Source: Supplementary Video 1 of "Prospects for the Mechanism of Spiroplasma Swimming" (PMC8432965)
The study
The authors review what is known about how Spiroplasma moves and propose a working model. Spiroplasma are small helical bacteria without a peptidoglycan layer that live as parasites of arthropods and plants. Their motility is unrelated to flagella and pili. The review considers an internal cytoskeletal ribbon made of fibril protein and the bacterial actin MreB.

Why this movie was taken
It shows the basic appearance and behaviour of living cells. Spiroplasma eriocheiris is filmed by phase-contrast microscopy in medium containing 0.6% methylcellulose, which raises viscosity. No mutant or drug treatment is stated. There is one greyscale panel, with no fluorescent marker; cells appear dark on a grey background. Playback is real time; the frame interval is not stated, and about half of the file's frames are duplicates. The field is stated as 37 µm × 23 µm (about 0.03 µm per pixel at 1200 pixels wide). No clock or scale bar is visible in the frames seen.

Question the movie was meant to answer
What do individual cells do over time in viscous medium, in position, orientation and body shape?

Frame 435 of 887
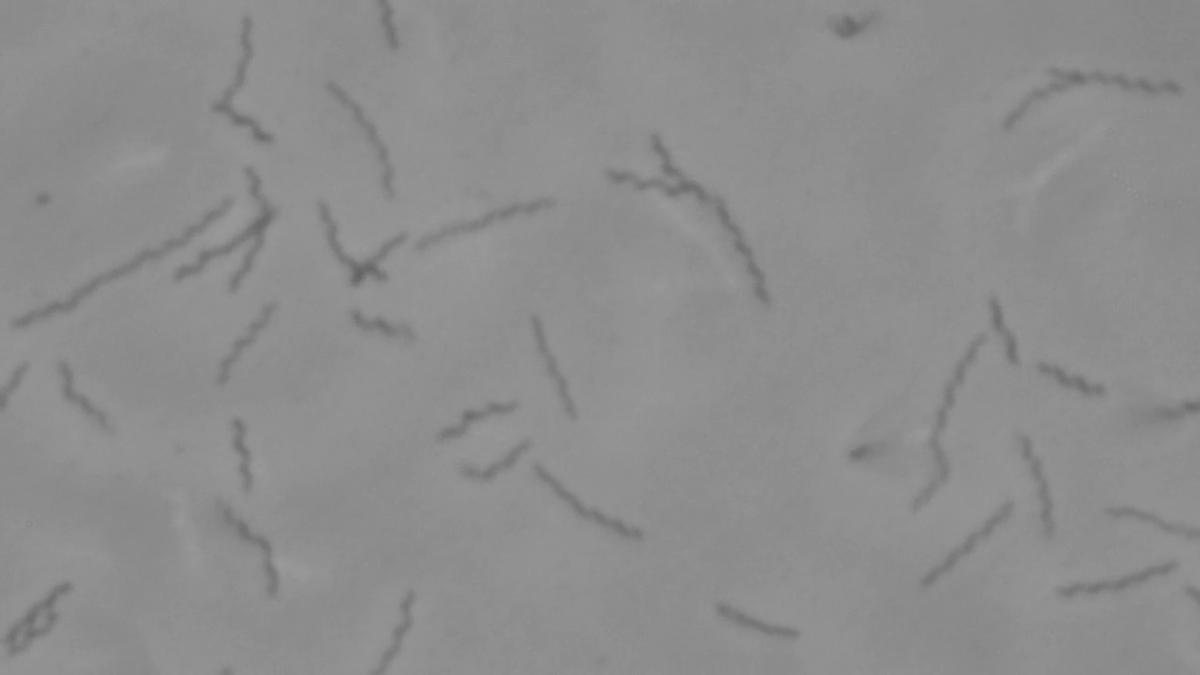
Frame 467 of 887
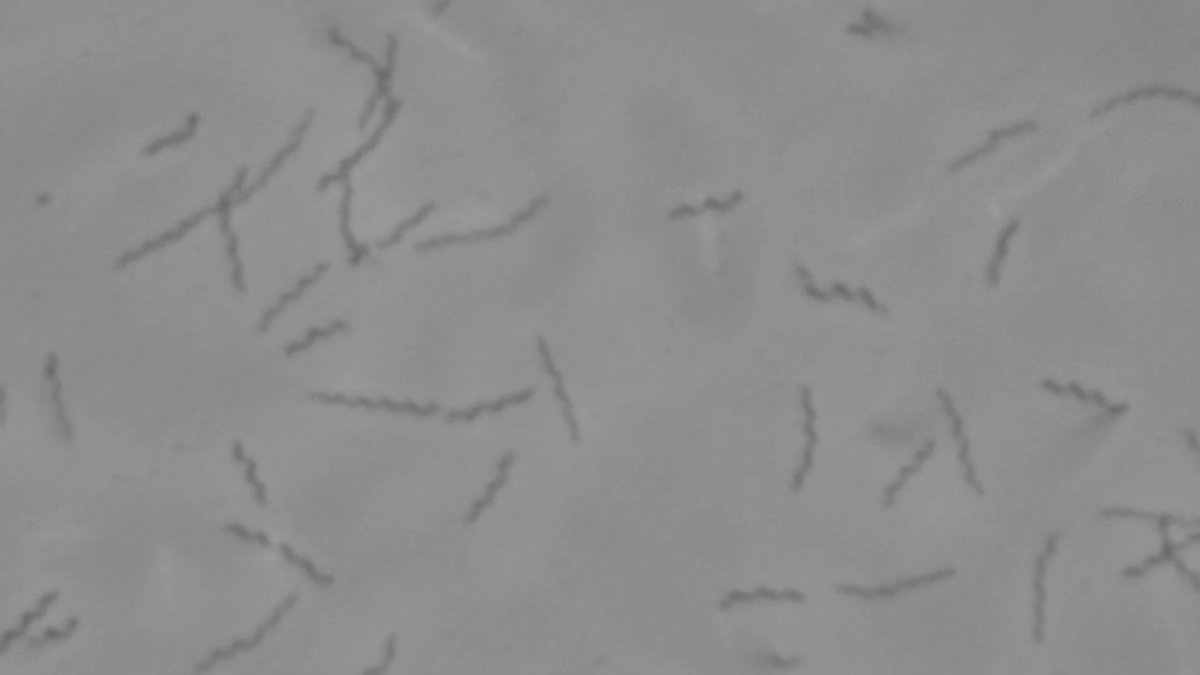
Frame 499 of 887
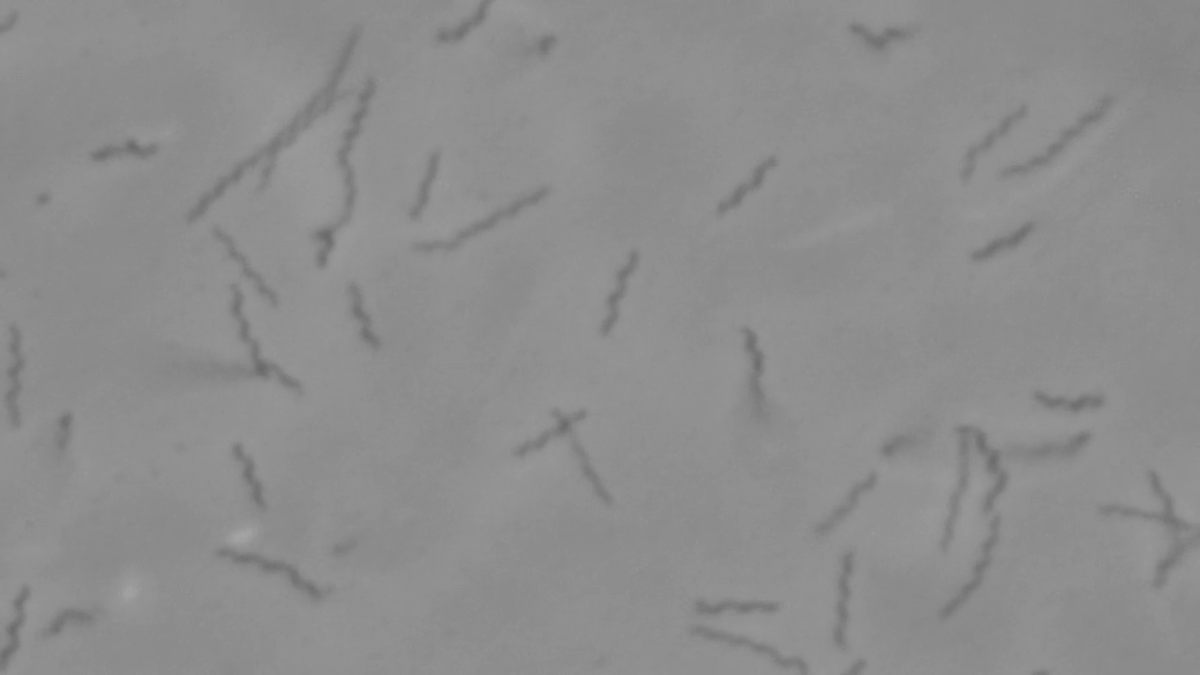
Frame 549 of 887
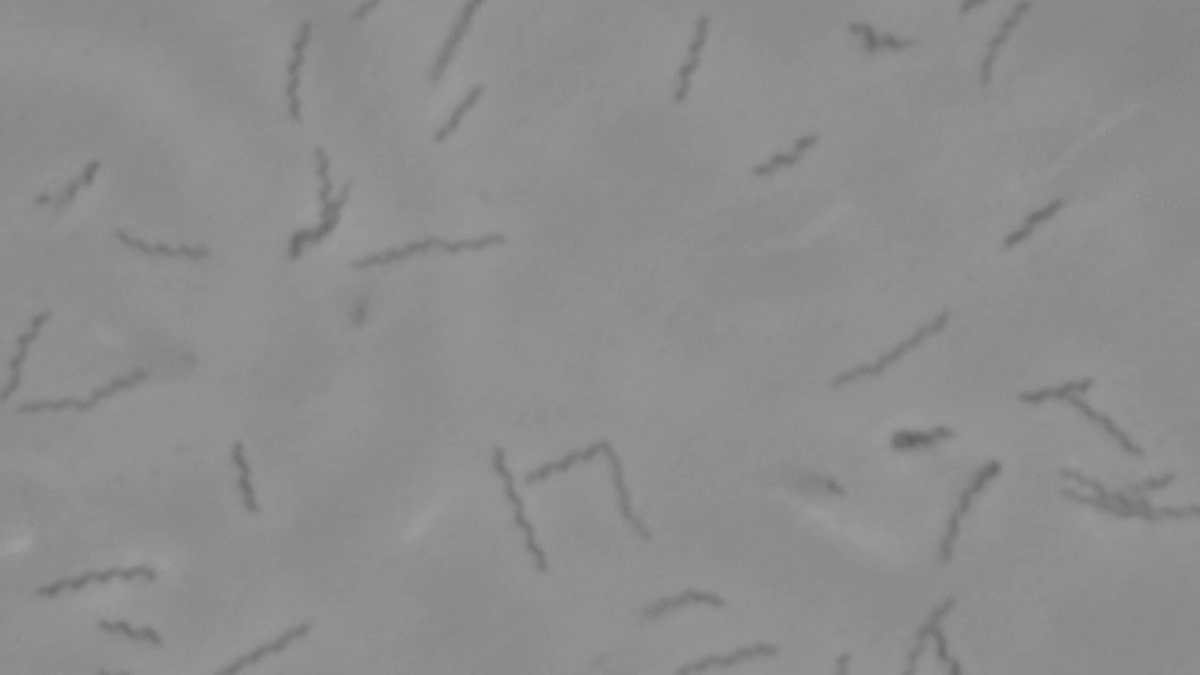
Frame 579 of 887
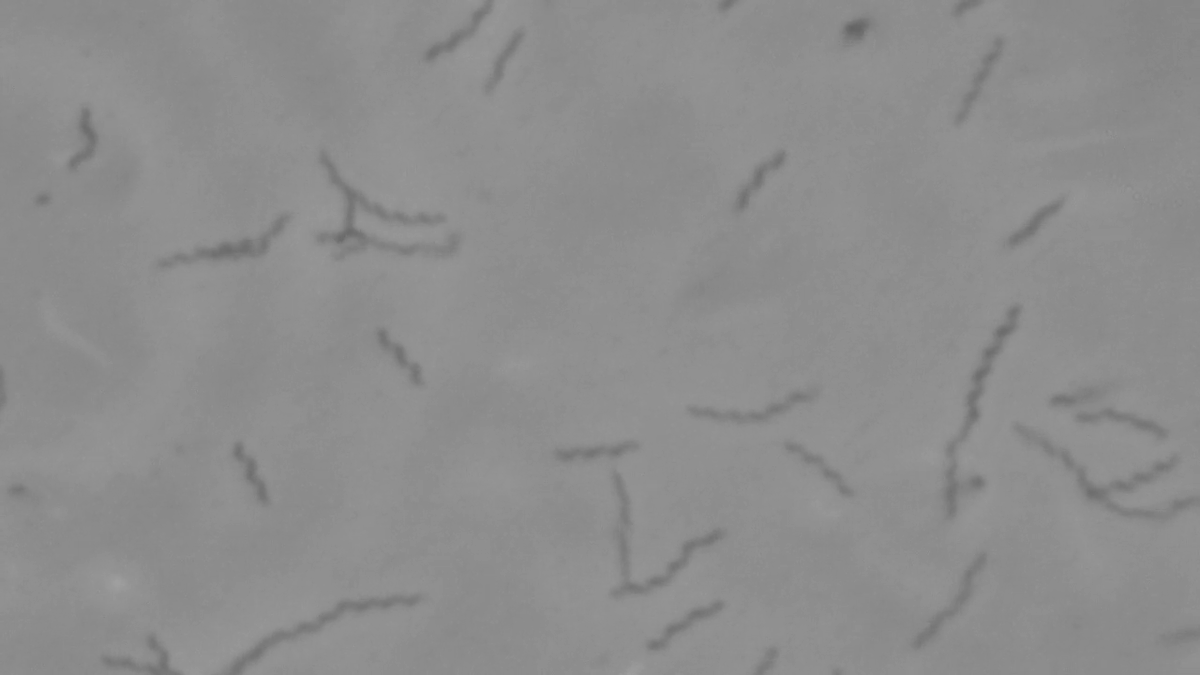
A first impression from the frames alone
One nearly motionless cell keeps its near end at the original junction while the tangle wanders away and returns, suggesting a held founder cell. Seen: from about 406 to 507 the right-hand cell, roughly 4 µm, keeps almost the same place and angle with its left end close to the 289 junction. The tangle's own junction meanwhile moves left. At 532-557 that end is displaced about 1-2 µm, and by 608-657 a cell end is again at the earlier spot. Inference: what persists at this site may be a particular cell or a held pole, not a sticky patch that catches everyone. It would act as a seed on which other cells gather. Whether it is the same cell at 406 and 657 is not certain, because several cells join in between.

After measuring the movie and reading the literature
A parked bacterium, but probably not a cluster founder
One spiral bacterium really does park with one end at a fixed spot, wander off to a nearby tangle and come back to the same spot once, but the movie gives no good sign that it is the seed on which the other cells gather.

The tests that would settle this, surface imaging and removing the cell, cannot be run on a phase-contrast movie. What can be said rests on one cell, one excursion and one movie. The stillness is real; the founder role is not supported.

From frame 405 to 515 the right-hand cell, 4.5 µm long, keeps its left end within about 0.4 µm of one point, in 56 of 56 decoded frames. The other end swings more across the axis (0.21 against 0.07 µm), as if pivoting near the tangle, though along the axis both ends wobble equally. An unanchored tracker agrees, and drift is negligible. The cell is alive: it bends without going anywhere. Meanwhile the tangle's densest part recedes from 1.4 to 3.1 µm away.

The cell then leaves. From about 519 it moves more than 2 µm left, meets the tangle by 557-563, overlaps with a shorter cell, and by 609 its end is back within 0.06 µm of the earlier mean. When the overlapping cells part at 635, the stayer measures 4.8 µm and the other 3.5 µm (4.5 and 3.0 by eye). It is very probably the same cell. By 665 it has gone to the tangle again.

Against a seed: the tangle formed at about 197-209 from several cells, before this cell can be identified. At 501-517 it sat alone, with contact in 1 of 9 frames, and it then went to the tangle. One other held cell, at lower left, seen with a fixed end in sampled frames from 1 to 705, gathered no lasting cluster.

Against my reading: by the same measure, signal near this cell's end was raised in 77% of frames at 405-515 and 36% at 609-657, but in only 0-10% at the control in 6 of 7 windows (49% in the seventh). Closeness to the tangle may explain this, but the cell's own influence is not excluded, and one control is weak.

Return to the same point fits a place on the glass or a swimming reversal. The tangle recurs within about 1.4 µm of it in 5 of 9 windows, not in the other 4, so a sticky area is possible, unproven. Another resident arm could also be the anchor.

No figure of the source review shows clusters or held cells, nor do the passages searched. Live S. eriocheiris held on glass while reversing is known and used as an assay (PMC5289999). What is left as new is one release and return beside a tangle; seven searches found no such report.

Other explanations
1. B is a held founder that seeds the cluster: about 0.1. For: frequent contacts at its end (77%). Against: the hub predates any identifiable B; B followed the tangle; 1 of 9 frames with contact when alone; a held cell elsewhere did not gather others.
2. A sticky area of glass gathers cells and recaptures B's end: about 0.3, compatible with the best reading. For: return to within 0.06 µm (1 event); occupancy peaks at (392,236), (376,236), (380,228), (408,232), (404,240) in 5 of 9 windows from frame 197, excluding the whole-range window. Against: in the other 4 windows, 395-515, 465-515 (nested), 519-607 and 609-657, the field's peak was elsewhere, and at 465-515 the hub was unremarkable (81st percentile). Those peaks lie about 0.4-1.4 µm from B's point.
3. Another resident, the short upper-left arm seen in most frames of 507-669, is the anchor: about 0.2; identity not tracked through crowding.
4. No attachment; forward and backward kinks cancel: about 0.15. For: axial wobble is equal at both ends (0.13 µm). Against: steadier left end across the axis, exact return.
5. Drift, splice or mistaken identity: under 0.1.
These overlap and do not sum to 1.

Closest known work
PMC5289999 (opened by keyword): nearest. Same species; cells occasionally attach to glass and still reverse, used as a tethered-cell assay (Fig. 4F-G, Movie 5, read in text, not viewed). Same: a live cell held while switching. Different, and what is left as new: one release and return to the same point beside a tangle, in methylcellulose. Its reference list names Ammar et al. 2004, an attachment tip in spiroplasmas (not opened).
PMC6244147 (opened by keyword): variable motor velocity between cells and over time; no attached or clustered cells in the passages returned.
PMC7568532 (abstract only): motile Caulobacter rosettes; different organism and mechanism.
Seven searches returned no Spiroplasma asters or founder cells; they match titles and abstracts only.

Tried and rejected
First endpoint tracks were seeded about 20 px off and followed the wrong cell; discarded. Debris minimum as a drift gauge used the wrong crop; replaced by block correlation. Automatic survival (218 of 6089 endpoint starts) is dominated by tracking loss, so it is not a rate of held cells; it does recover the debris speck, the control cell and B. Tracing B before about 375 failed: two right-hand arms overlap and cross at 339-381. Spot occupancy during the excursion is inflated by B's own body and was not used. The disc-occupancy comparison (628 at the control vs 894 at the hub) compares a cell with a tangle, so the end-contact measure replaces it; that measure partly goes against me. Site (1146,508), 1 of 4 auto-detected sites, was dropped after viewing.

